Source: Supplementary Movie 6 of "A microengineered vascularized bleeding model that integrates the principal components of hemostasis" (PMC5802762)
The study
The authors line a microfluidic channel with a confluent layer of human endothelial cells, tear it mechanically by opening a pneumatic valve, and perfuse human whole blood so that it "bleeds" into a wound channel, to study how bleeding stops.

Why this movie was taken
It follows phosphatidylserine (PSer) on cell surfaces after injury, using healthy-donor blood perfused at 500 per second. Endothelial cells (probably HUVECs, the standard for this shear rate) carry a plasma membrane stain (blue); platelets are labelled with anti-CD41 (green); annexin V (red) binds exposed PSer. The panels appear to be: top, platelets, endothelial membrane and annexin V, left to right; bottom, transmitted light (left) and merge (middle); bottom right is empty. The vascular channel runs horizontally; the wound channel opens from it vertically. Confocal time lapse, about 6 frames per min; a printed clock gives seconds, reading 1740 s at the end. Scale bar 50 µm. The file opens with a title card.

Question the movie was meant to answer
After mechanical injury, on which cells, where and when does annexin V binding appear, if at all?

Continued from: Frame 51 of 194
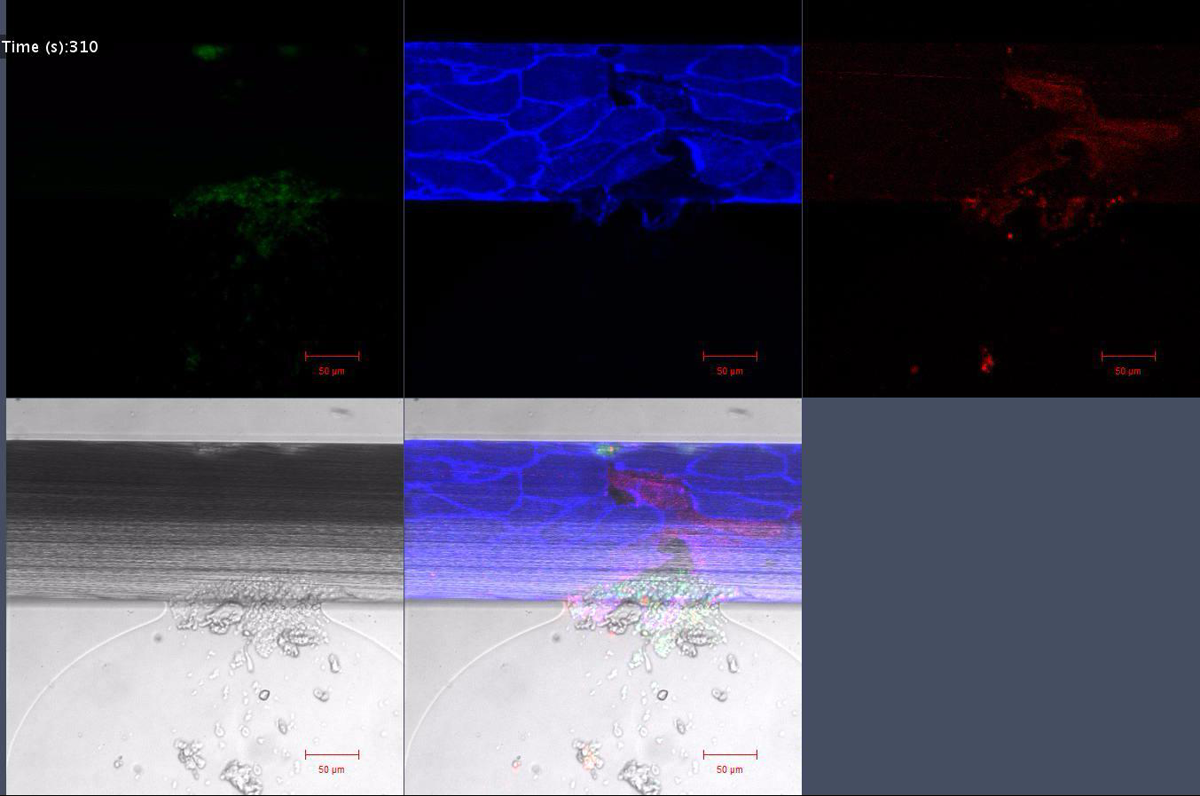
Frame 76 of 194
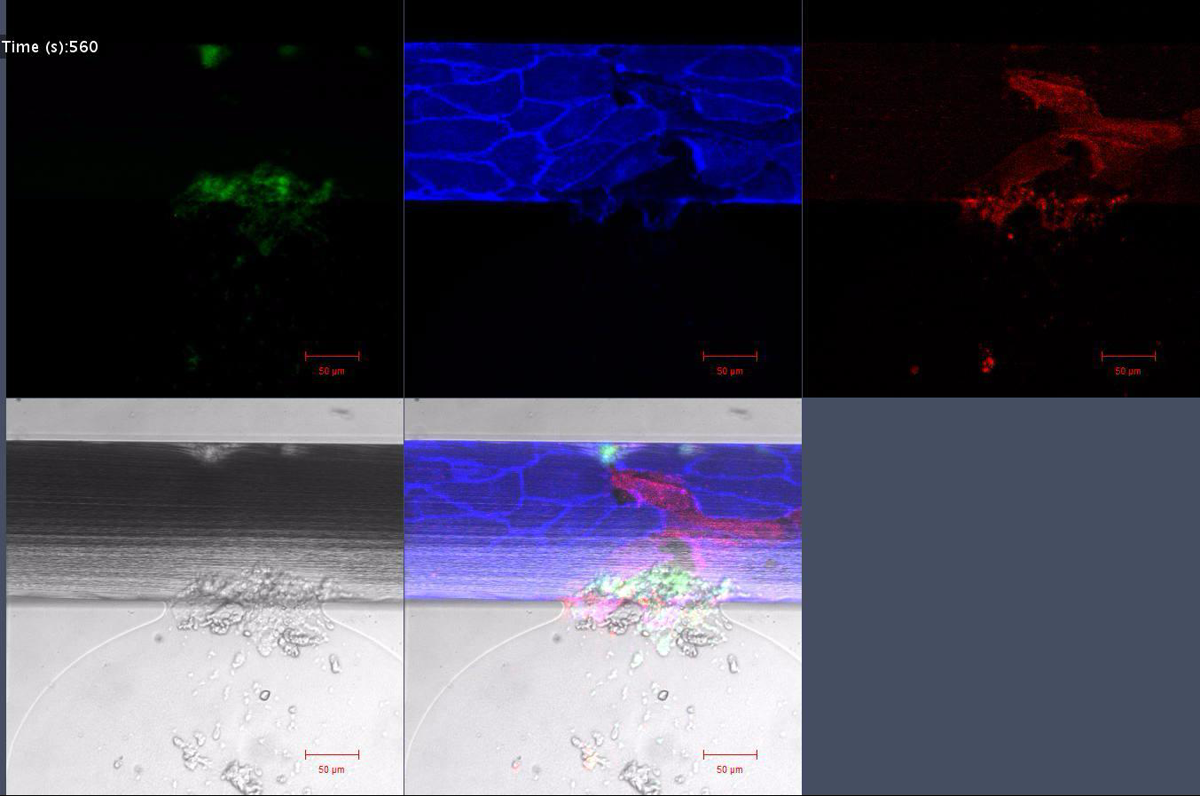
The plug keeps growing on its blood-facing side while its last small leaks close. Luminal CD41 signal about triples between 310 and 560 s, fastest until about 480 s and then at less than half that rate. Its wound side hardly changes. Recruitment is probably slowing as soluble agonists wash away and the wound becomes buried, though local compaction could also concentrate CD41.

Single red cells still slip past the plug from time to time until about 500 s and are swept on, so some fluid must still seep through; others below the plug keep their positions and are probably stuck.

Annexin V brightens mainly on the same endothelial cells until their full outlines stand out, while intact neighbours stay at background. Exposure is slightly wider, however: the cell on one margin of the tear, close to background until about 300 s, now becomes detectable, and a cell further along the vessel also strengthens. This suggests delayed failure of cells hurt at the start rather than a signal relayed through the sheet. Granular annexin V also strengthens beneath the CD41-brightest layer, where it follows the torn endothelial flaps better than the platelets.

At the upper wall, a CD41-rich thrombus now protrudes into flow with little annexin V, while the main endothelial gap stays open.

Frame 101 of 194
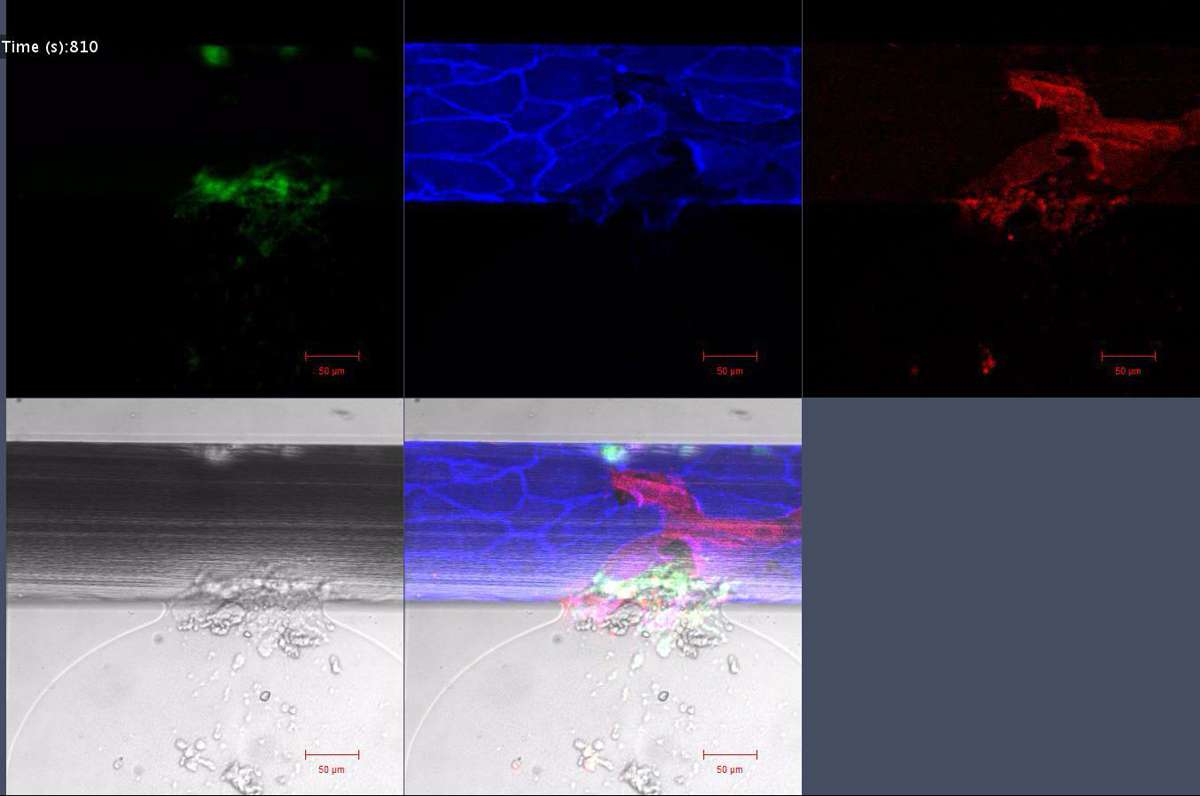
The plug is still growing into the lumen, more slowly, and has become an almost complete barrier to red cells. From 560 to 810 s luminal CD41 signal rises by nearly 30% and its edge advances several micrometres toward the passing blood, while the bright layer becomes more strand-like. Passing platelets probably keep joining it. Actomyosin contraction through αIIbβ3 and fibrin could also draw this layer together, but the wound-side parts of the plug shift by no more than about 1 µm, so no bulk contraction is detectable here. Red cells stream past; beyond the plug only one loose cell is seen passing, near 750 s, and another comes to rest beside a stuck one.

Annexin V rises by about a third on the same endothelial cells, including the late-appearing one at the tear's margin, while intact neighbours remain at background more than 12 minutes after the tear. Damage has therefore not spread detectably through the wider sheet. Granular annexin V still lies mainly on the wound side of the CD41-rich layer, following the torn flaps, so much of that division is probably between endothelium and platelets.

The upper-wall thrombus becomes rounder and its CD41 signal also increases, and the main endothelial gap remains open.

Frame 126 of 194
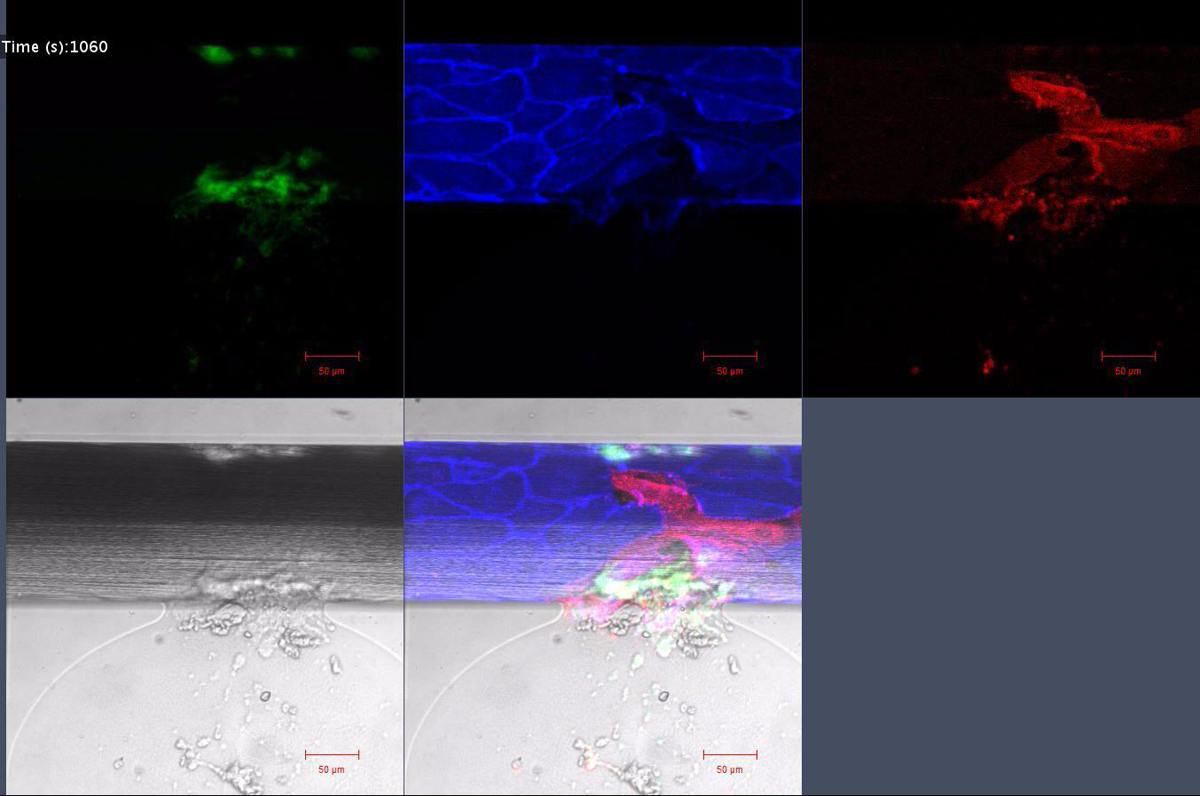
The plug holds as a stable seal while it keeps collecting platelets where flow brings them to unprotected wall. From 810 to 1060 s luminal CD41 signal rises by about a quarter and its edge advances by a further 8 µm or so, as a faint extension appears at or near the still-open endothelial gap, probably platelets adhering to exposed matrix and to one another. The wound side changes little. The upper-wall thrombus brightens and lengthens along the wall, its separate CD41 patches becoming more continuous; flow may also be drawing it out.

Red cells in the vessel still run as a dense stream along the far side and a paler one past the plug, a division present before injury whose boundary wanders, so it reflects uneven haematocrit in the incoming blood rather than the wound. No loose cells are seen passing beyond the plug; the deep clumps only rearrange slightly, gaining a link between them.

Annexin V keeps brightening on the same endothelial cells and on granular wound-side material, while intact neighbours stay at background. Exposure therefore looks long-lasting and confined to the original injury.

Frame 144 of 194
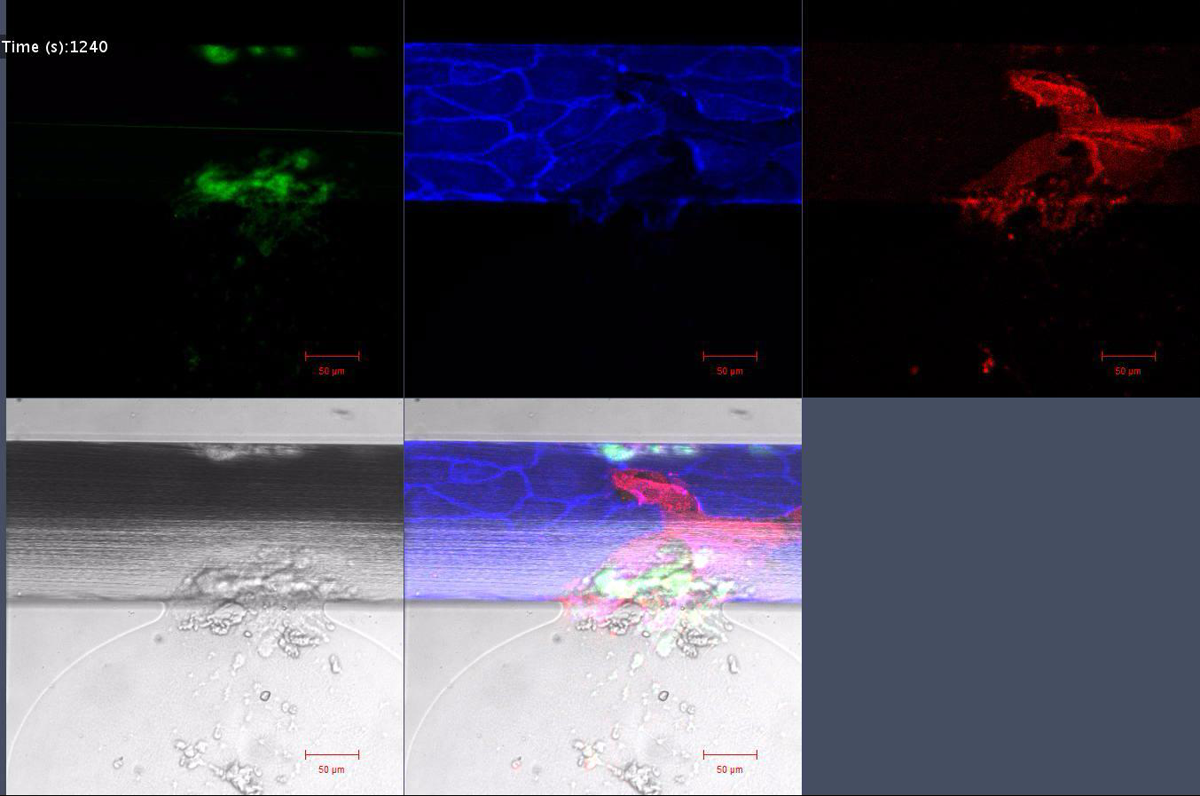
The plug remains sealed and is still enlarging slowly on its blood-facing side. Between 1060 and 1240 s, luminal CD41 signal increases by about 15%, filling in along the extension near the open endothelial gap, and from about 1150 s more of the granular mass is visible in the vessel. Platelets are probably still adding to this surface, although the paler passing stream also hides less of the plug, so the transmitted view alone would exaggerate the gain.

Red cells beyond the plug keep their positions and none is seen passing, so leakage of cells has stopped; plasma seepage cannot be judged. The upper-wall thrombus brightens only slightly.

Annexin V continues to rise on the same endothelial cells, while its wound-side signal is nearly steady and intact neighbours remain at background nearly 20 minutes after injury. Brief CD41 or annexin V lines in the lumen are probably labelled particles swept past during scanning; none visibly joins the plug.

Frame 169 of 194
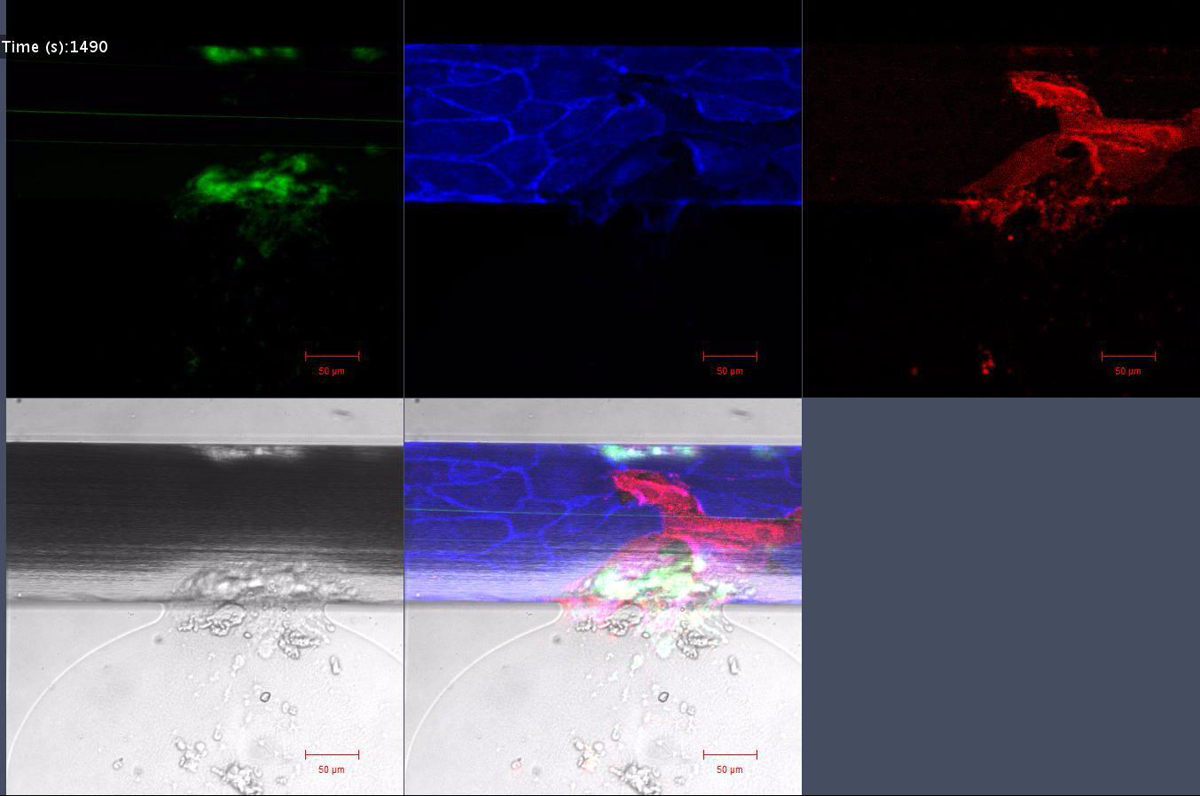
The plug remains a stable seal, and its growth is now tapering off. Between 1240 and 1490 s luminal CD41 signal rises by only about 9%, and the granular bulge does not clearly enlarge, so platelet addition has slowed or is nearly balanced by loss. The dense red-cell stream sometimes widens toward the wounded side, leaving a thinner, paler layer that curves over the plug as a low bulge. The plug probably diverts passing cells, but the boundary has wandered over a similar range for many minutes, which fits uneven haematocrit in the incoming blood rather than a change at the wound. Red cells beyond the plug stay in place, apart from slight rearrangement in the deep clumps, so no leak is visible.

The upper-wall thrombus becomes slightly more continuous along the wall without protruding further, consistent with slow local adhesion or flow-driven flattening.

Annexin V keeps the same endothelial outlines and wound-side granules, brightening by roughly a tenth on the strongest cells, with intact neighbours still at background. More than 20 minutes after injury, exposed phosphatidylserine remains accessible and local, although this does not show whether it still supports thrombin generation.

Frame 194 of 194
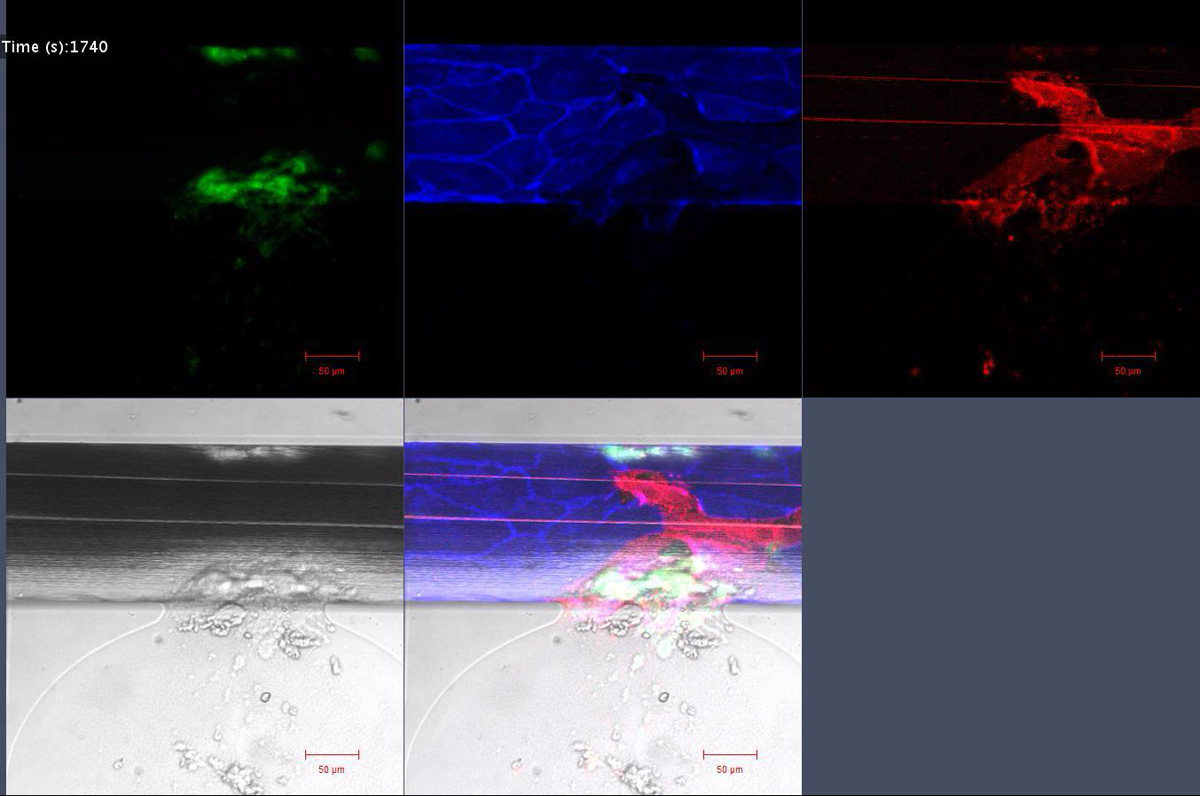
The injury has settled into a lasting seal. From 1490 to 1740 s the plug's main CD41 signal and granular bulge scarcely change, red cells beyond it stay in place, and blood still flows past. The endothelial gap has not closed, so the platelet plug, probably with unseen fibrin, rather than endothelial repair, holds the wound. Only a small CD41 patch, toward the far end of the annexin V-positive endothelium and away from the main plug, becomes clearer, probably from slow platelet adhesion.

Annexin V keeps the same pattern to the end and is still rising slowly on whole endothelial cells at and near the tear; it also marks granular wound-side material that follows the torn flaps, but little of the blood-facing platelet layer and no intact neighbour. Since 110 s some of the positive cells have lost about 60% of their membrane stain, against roughly 30% in negative neighbours, which points to membrane loss beyond bleaching. Damaged endothelium is therefore the broadest accessible phosphatidylserine surface here, although scrambling and membrane rupture remain indistinguishable. Two annexin V streaks at 1740 s, also visible in transmitted light, are probably passing cells or fragments; their origin is unknown.

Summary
An intact endothelium keeps flowing blood quiescent. Once torn, it lets blood escape until platelets block the opening, while exposed phosphatidylserine can offer a surface for thrombin generation. At 10 s the lining was closed, without adherent platelets or clear annexin V binding on most cells. The valve wall moved from 40 s; by 70 s a mouth about 140 µm wide had opened and the lining had torn. By 80 s several cells beyond the tear had lost about half their membrane stain in places. By 90 s blood was escaping, and faint CD41 signal marked the wound mouth. Annexin V faintly covered whole damaged cells by 110 s and kept brightening on them to the end. Platelets stopped nearly all red-cell escape by 270 s, about 200 s after the tear; single cells slipped through until about 500 s, with one more near 750 s. CD41 rose fastest on the blood-facing side until about 480 s, kept growing more slowly to about 1490 s, then levelled off. The plug held to 1740 s without endothelial closure. Fibrin, unlabelled, probably contributed.

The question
Annexin V binding does appear: mainly on whole endothelial cells bordering the tear and running from it across the vessel, and on granular material in the wound mouth that overlaps torn endothelial flaps better than platelets. Intact neighbours and most of the blood-facing platelet layer stay negative. Weak points at the torn margin are just detectable at 90 s (frame 29), and points and whole cells are visible by 110 s (frame 31). Whole cells are clear by 230 s (frame 43), still brightening at 1060 s (frame 126) and at 1740 s (frame 194). One cell at the tear's margin becomes positive only after about 300 s. The movie answers clearly for endothelium, partly for platelets, whose signal overlaps torn flaps. Exact onset is uncertain because focus and detection changed between 70 and 110 s; one injury cannot show generality.

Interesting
First, several annexin V-positive endothelial cells keep little CD41; a line of platelets along one cell's edge peaked by about 190 s and then dwindled. Phosphatidylserine alone may not hold platelets at this shear. In mouse laser injury, too, phosphatidylserine appeared along the vessel wall rather than in the platelet aggregate (PMC10231982). I am fairly confident of the pattern, less of the cause. Imaging von Willebrand factor and collagen, and blocking each, would test it.

Second, the most strongly annexin V-positive cells had lost membrane stain by 80 s, before binding was seen, and some later lost it faster than their neighbours. They may have lost membrane or ruptured rather than scrambled lipid. I am moderately confident of the loss, less of its meaning, because annexin V was barely detectable at 80 s. An impermeant DNA dye, calcium imaging and endothelium lacking TMEM16F or TMEM16E would separate these routes.

Third, the plug has a CD41-rich blood-facing layer and annexin V-rich wound-side material. In other thrombi, phosphatidylserine-exposing platelets lie in the centre (PMC3562181), but here the wound-side signal follows endothelial membrane, so torn flaps may explain most of it. Three-dimensional imaging with P-selectin, fibrin and a thrombin sensor, at different shear rates, would test it.

